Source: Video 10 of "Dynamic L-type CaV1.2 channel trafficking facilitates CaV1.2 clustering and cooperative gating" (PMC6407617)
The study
The authors express fluorescently tagged CaV1.2 channels in cultured tsA-201 cells (a human embryonic kidney-derived line), film where the channels are inside the cell and near its surface, and test whether microtubules and actin filaments matter for channel trafficking, clustering and activity.

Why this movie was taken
It is the combined-drug condition in a set that also has vehicle, nocodazole alone and cytochalasin-D alone. The cell was treated for 6 h before imaging with 10 µM nocodazole (to depolymerise microtubules) plus 10 µM cytochalasin-D (to depolymerise actin filaments). Red is CaV1.2 fused to tagRFP, expressed with the accessory subunits β3 and α2δ; the paper calls the discrete red structures CaV1.2 vesicles. Single panel, live spinning-disk confocal recording of z stacks (0.5 µm steps) over time, at room temperature; the frames are probably projections, but this is not stated for this movie. The printed clock runs from 0 to 119 s over 120 frames, about 1 s apart. Scale bar 10 µm.

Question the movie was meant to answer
How do the CaV1.2-containing structures behave over time in a cell treated with both drugs?

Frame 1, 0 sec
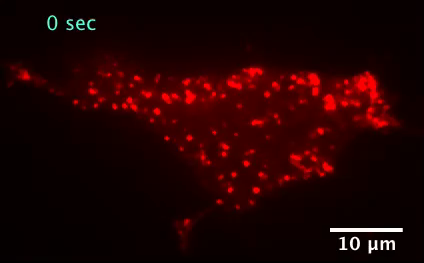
This tsA-201 cell is expressing the pore-forming CaV1.2 subunit fused to tagRFP, along with β3 and α2δ, which in other work help the channel leave the ER and reach the surface. Normally the channels pass through the Golgi into membrane carriers, motors haul these over long distances along microtubules, and actin with myosin handles short moves, tethering and delivery at the cortex; channels are also endocytosed and recycled. Six hours of nocodazole plus cytochalasin-D should have removed both track systems, so the movie asks what motion CaV1.2 structures keep without them.

At the start, most of the bright CaV1.2 sits in discrete puncta scattered through the cell body, over a weak diffuse haze that may be ER or surface channel. The puncta are not gathered around one perinuclear centre, as expected if microtubules no longer focus the endomembranes, though the filaments are unlabelled and their loss cannot be checked here. Larger clumps crowd the cell's corners and one long edge, and the thin processes also hold channel, perhaps delivered before the drugs acted. The clumps could be clustered vesicles, scattered Golgi fragments, endosomes, or puncta overlapping in a projection. One frame cannot tell whether any are moving.

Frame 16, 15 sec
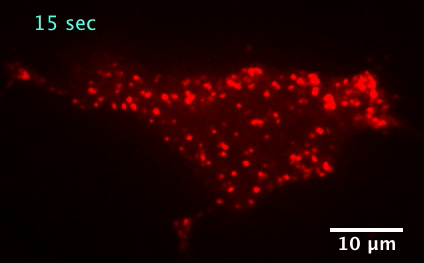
Almost all the CaV1.2 puncta are held in place, so this cell shows little sign of long-range channel transport. The puncta can be matched one to one across the 15 s; the typical one ends about 0.07 µm from where it began, and none that can be followed ends more than about 0.25 µm away. In other cells, motors carry vesicles along microtubules at roughly 0.5–1 µm/s, so an uninterrupted run this long would cover several micrometres. I see none, which fits loss of the tracks.

What remains is small jitter and slight rearrangement within the crowded group near the lower corner. This is probably thermal motion confined by crowded cytoplasm, or by tethering to other membranes, rather than directed travel. The large clumps also persist, arguing against chance passing of mobile vesicles. The slightly weaker haze may be bleaching and is not evidence of channel delivery. In the vehicle cell filmed for the same study, the pattern of CaV1.2 structures changes much more over a similar time, so such stillness is not the usual state of these structures, although each condition is represented here by one cell.

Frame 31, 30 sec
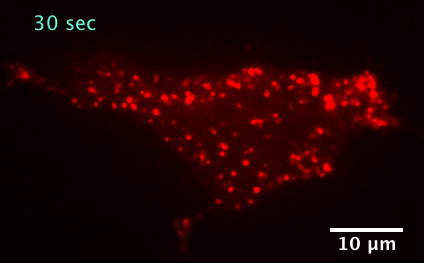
The CaV1.2 structures remain confined: the brighter puncta keep their places for a second 15 s, and none makes a run out and back in between. That weakens the possibility that the earlier match of start and end positions hid brief motor-driven excursions. Simple loss of tracks may not be the whole story. A freely diffusing vesicle with a coefficient of about 0.01 µm²/s would typically wander about 1 µm in 30 s, yet the typical punctum here has shifted only about 0.1 µm. Large size, crowded cytoplasm or attachment to other membranes or the cell surface could hold them.

The looser motion is again in the crowded group near the lower corner, where a dim punctum shifts by about 0.3 µm and the group settles into a more open arrangement, without travelling together or leaving. Local diffusion probably suffices, although movement in depth would be hidden in a projection. The large clumps neither visibly fuse nor disperse, and the cell outline holds.

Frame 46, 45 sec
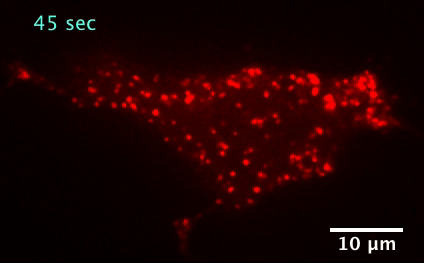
The CaV1.2 structures stay in place for a third 15 s, with no directed run, fusion or splitting of the bright puncta I can follow. Their displacement does accumulate, but slowly: the typical punctum is now about 0.16 µm from where it began, against 0.11 µm at 30 s, whereas free diffusion at 0.01 µm²/s would have carried it more than 1 µm. Part of even this small change is shared by neighbours, most clearly in the narrow arm of the cell that leads into one of the thin processes, where the puncta have edged together by more than 0.1 µm since the start. That looks like the surrounding cytoplasm shifting slightly with its vesicles still held in it, so it strengthens the case for confinement or tethering over free wandering.

Close neighbours near the cell centre keep their spacing and orientation, as expected if they share a membrane or are held by the same surroundings, such as the ER network or crowded cytoplasm. In the lower-corner group, a dim arc in the ring resolves into separate puncta, while the bright members move less than 0.1 µm, so the ring, perhaps around an unlabelled organelle, changes only locally. No bright punctum clearly vanishes, giving no sign of bulk delivery to the surface, though small, dim carriers could escape detection.

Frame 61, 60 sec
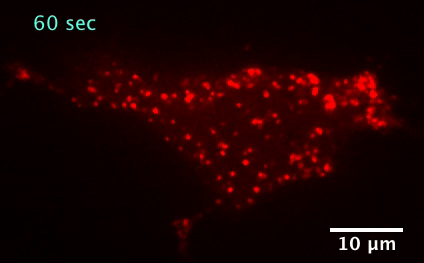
The CaV1.2 structures remain confined for a fourth 15 s, so through the first minute this cell shows no long-range transport among the puncta I can follow. Nocodazole can spare a stable subset of microtubules in other cells. If such survivors were carrying these structures, an occasional run would be expected, and none appears, including among the well-separated puncta along the lower-left edge. Room temperature also slows motors and membrane traffic, so the stillness may not be due to the drugs alone.

The main change is shared rather than individual. Puncta throughout the narrow arm of the cell move together toward its upper edge by about 0.1 µm, while the clumps at the broad opposite end hardly move. Independent thermal jitter would not choose one direction, and a stage shift would have carried both ends, so the cytoplasm of the arm is probably being displaced slowly with its vesicles still embedded. With cytochalasin-D present, recoil of residual contractile material or slow relaxation of a weakened cortex could do this. The large clumps keep their shape, with no visible budding or coalescence, and the thin processes neither extend nor retract. Stationary puncta may still exchange individual channels, which this recording cannot show.

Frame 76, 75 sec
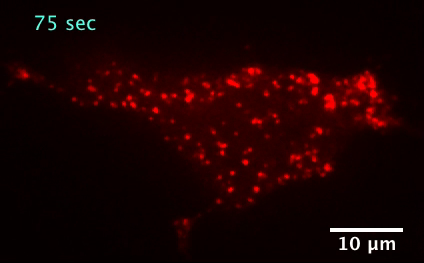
The CaV1.2 structures stay confined for a fifth 15 s, and I see no directed run, fusion, splitting or loss of a bright punctum. Even the lower-corner group keeps its arrangement this time, with only slight jitter among its dim members.

Isolated puncta in the sparse cell centre, a micrometre or more from any labelled neighbour, are held as firmly as those in the clumps. Crowding among channel-bearing structures therefore cannot be the main restraint, and something unlabelled must hold them. Candidates are contacts with the ER, attachment to the plasma membrane, or the intermediate filaments that neither drug directly depolymerises. In other cells, cytochalasin-D also leaves residual actin aggregates, which might trap some of the larger clumps. Some puncta may instead be channel clusters in the surface membrane, which would be expected to move little anyway; a projection cannot separate these from vesicles just beneath.

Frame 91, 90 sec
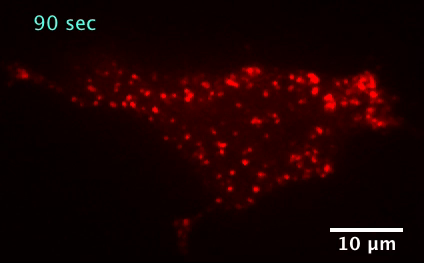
The CaV1.2 structures remain confined for a sixth 15 s, with no run, fusion or splitting among those I can follow. Channel in the two thin processes also stays separate from that in the cell body: no bright punctum travels along either narrow neck. Such processes are usually supplied by motors on microtubules, so this fits lost tracks, though traffic there could be too sparse to catch in 90 s. Several puncta in the lower-left cell body edge together by about 0.1 µm, again a shared shift of their surroundings rather than separate journeys.

The small size of the remaining jitter may have a second cause, because actomyosin helps stir the cytoplasm. In fibroblasts, inhibiting myosin-II cuts small-scale vesicle diffusion about 10- to 40-fold, whereas cytochalasin-D only roughly halves it and a microtubule drug barely changes it (PMC6125338). Loss of actin could therefore contribute here, but that comparison suggests it need not explain the whole of the stillness, and tethering or crowding remains likely. The dimming of some faint puncta is slight and probably bleaching or a change in focus, so it is not evidence of exocytosis.

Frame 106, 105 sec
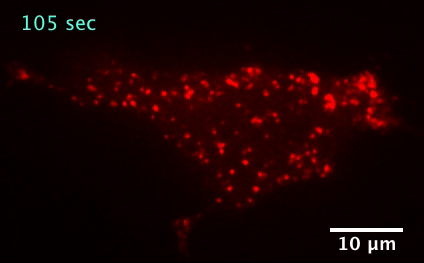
A small neighbourhood of CaV1.2 structures now shifts as one. In the upper band, a three-lobed clump and the puncta around it, still until about 92 s, move together toward the nearby cell edge by 0.3–0.45 µm before 105 s, keeping their arrangement. That is roughly 0.03 µm/s, more than ten times slower than a usual motor run, and it involves the whole group rather than one vesicle leaving its neighbours. A local displacement of the cytoplasm or cortex holding them is therefore more likely than transport along a surviving track. Puncta in the adjoining narrow arm edge the same way by about 0.1 µm, while the clumps at the broad end stay put. No single punctum runs, and none clearly fuses, splits or vanishes.

In other cells, losing microtubules alone releases the Rho activator GEF-H1 and raises actomyosin contractility, which can round the cell (PMC7399486). Cytochalasin-D should oppose this, and no wholesale pulling-in shows here. A slow pull from residual actomyosin, or relaxation of a weakened cortex, could still move this part, but neither force is labelled. The channels therefore sit in cytoplasm that is nearly, but not completely, mechanically quiet.

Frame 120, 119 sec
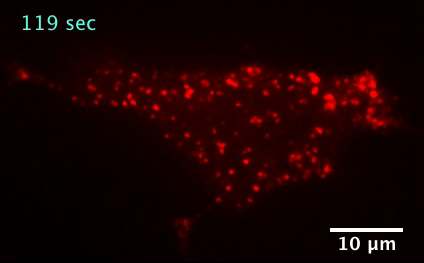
The CaV1.2 structures stay confined through the last interval, so over nearly two minutes this cell shows no long-range channel transport among the puncta I can follow. Two small changes occur near the cell centre. A short clump shows its two or three lobes more distinctly without any of them leaving, partly because it has dimmed enough for the lobes to be told apart. Nearby, two neighbouring structures draw closer, from about 0.9 to 0.7 µm between centres, yet a dip in signal still separates them. These are probably neighbouring membranes held close but not fused, whose spacing shifts by a fraction of a micrometre.

The persistent stillness fits a cell in which motors have lost their tracks and the remaining membranes are held by tethers or dense cytoplasm. In the study's companion movies, the vehicle cell rearranges its CaV1.2 pattern far more and the nocodazole-only cell is intermediate, whereas the cytochalasin-D-only cell is nearly as still as this one. Actin loss may therefore contribute much of the effect, but single cells of such different shape cannot settle which filament matters. Nor does stillness mean the channels are inactive, because those already in the surface membrane could still open; calcium current would have to be measured separately.

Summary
In an undrugged cell, motors would be expected to carry CaV1.2 membranes along microtubules, with actin and myosin handling short moves and delivery at the cortex. After 6 h in nocodazole plus cytochalasin-D, this cell holds its CaV1.2 structures nearly in place. At 0 s, puncta are scattered through the cell body, with larger clumps at the corners and along one edge. From 0 to 119 s, most bright puncta can be matched one to one; the typical one ends 0.3 µm from where it began, none that can be followed is more than about 0.8 µm away, and no directed run appears. Much of that displacement is shared by neighbours. Puncta in the narrow arm of the cell creep together by about 0.35–0.7 µm and those in the lower-left cell body by about 0.4 µm, while the clumps at the broad end and the tips of both processes barely move. Between about 92 and 105 s, one group in the upper band moves together by 0.3–0.45 µm. Other change is local: the lower-corner group opens by 45 s, and two central neighbours draw closer by 119 s without clearly fusing. Tethering or dense cytoplasm probably holds the channels within a cell body that deforms slightly. The puncta dim by about a quarter, with the haze falling alongside, which probably reflects bleaching.

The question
With both drugs present, CaV1.2 structures mostly stay confined, showing small jitter, slight local rearrangement and slow shared drift, without visible long-range transport, clear fusion or mass loss. The persistent pattern at 0, 30, 60, 90 and 119 s shows this clearly for the bright structures in this one cell. The study's other movies give context. After 60 s, allowing for small local shifts, the CaV1.2 pattern still matches itself at a correlation of about 0.93 here, against 0.83 with cytochalasin-D alone, 0.58 with nocodazole alone and 0.35 with vehicle. The order supports a drug effect, but each condition is one cell, the cells differ in shape and brightness, and the noisier movies score lower even over 2 s. It therefore does not establish which filament matters. Very dim carriers, runs shorter than the 1 s frame interval, depth movements, surface insertion and channel activity remain unresolved.

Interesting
First, the narrow arm creeps at roughly 3–6 nm/s in one direction while the opposite end stays, and one upper-band group moves about ten times faster for some 15 s. Stage drift should move everything, so the cell body is probably relaxing or being pulled by residual contractile material. I am sure of the shifts, less of their cause. Tracking puncta with a membrane marker, an actin label and fixed beads, with and without a myosin-II inhibitor, would test it.

Second, the cytochalasin-D-only cell is nearly as still as this one, while the nocodazole-only cell keeps more motion. Actin may matter more for everyday mobility of these structures than a purely microtubule-based view predicts. In fibroblasts, however, cytochalasin-D only about halves vesicle diffusion (PMC6125338), and the cytochalasin-D cell here is compact and crowded, so confidence is low. Tracking many cells per condition would test it.

Third, CaV1.2 clumps concentrate at the cell's corners and remain there throughout, and some look ring-like around a dim centre. They may be held near adhesions or residual actin aggregates, sit on enlarged endosomes, or simply overlap in a projection. The enrichment is clear, its cause uncertain. Paxillin, actin, Rab5 and Rab7 labels with z-resolved imaging would help.

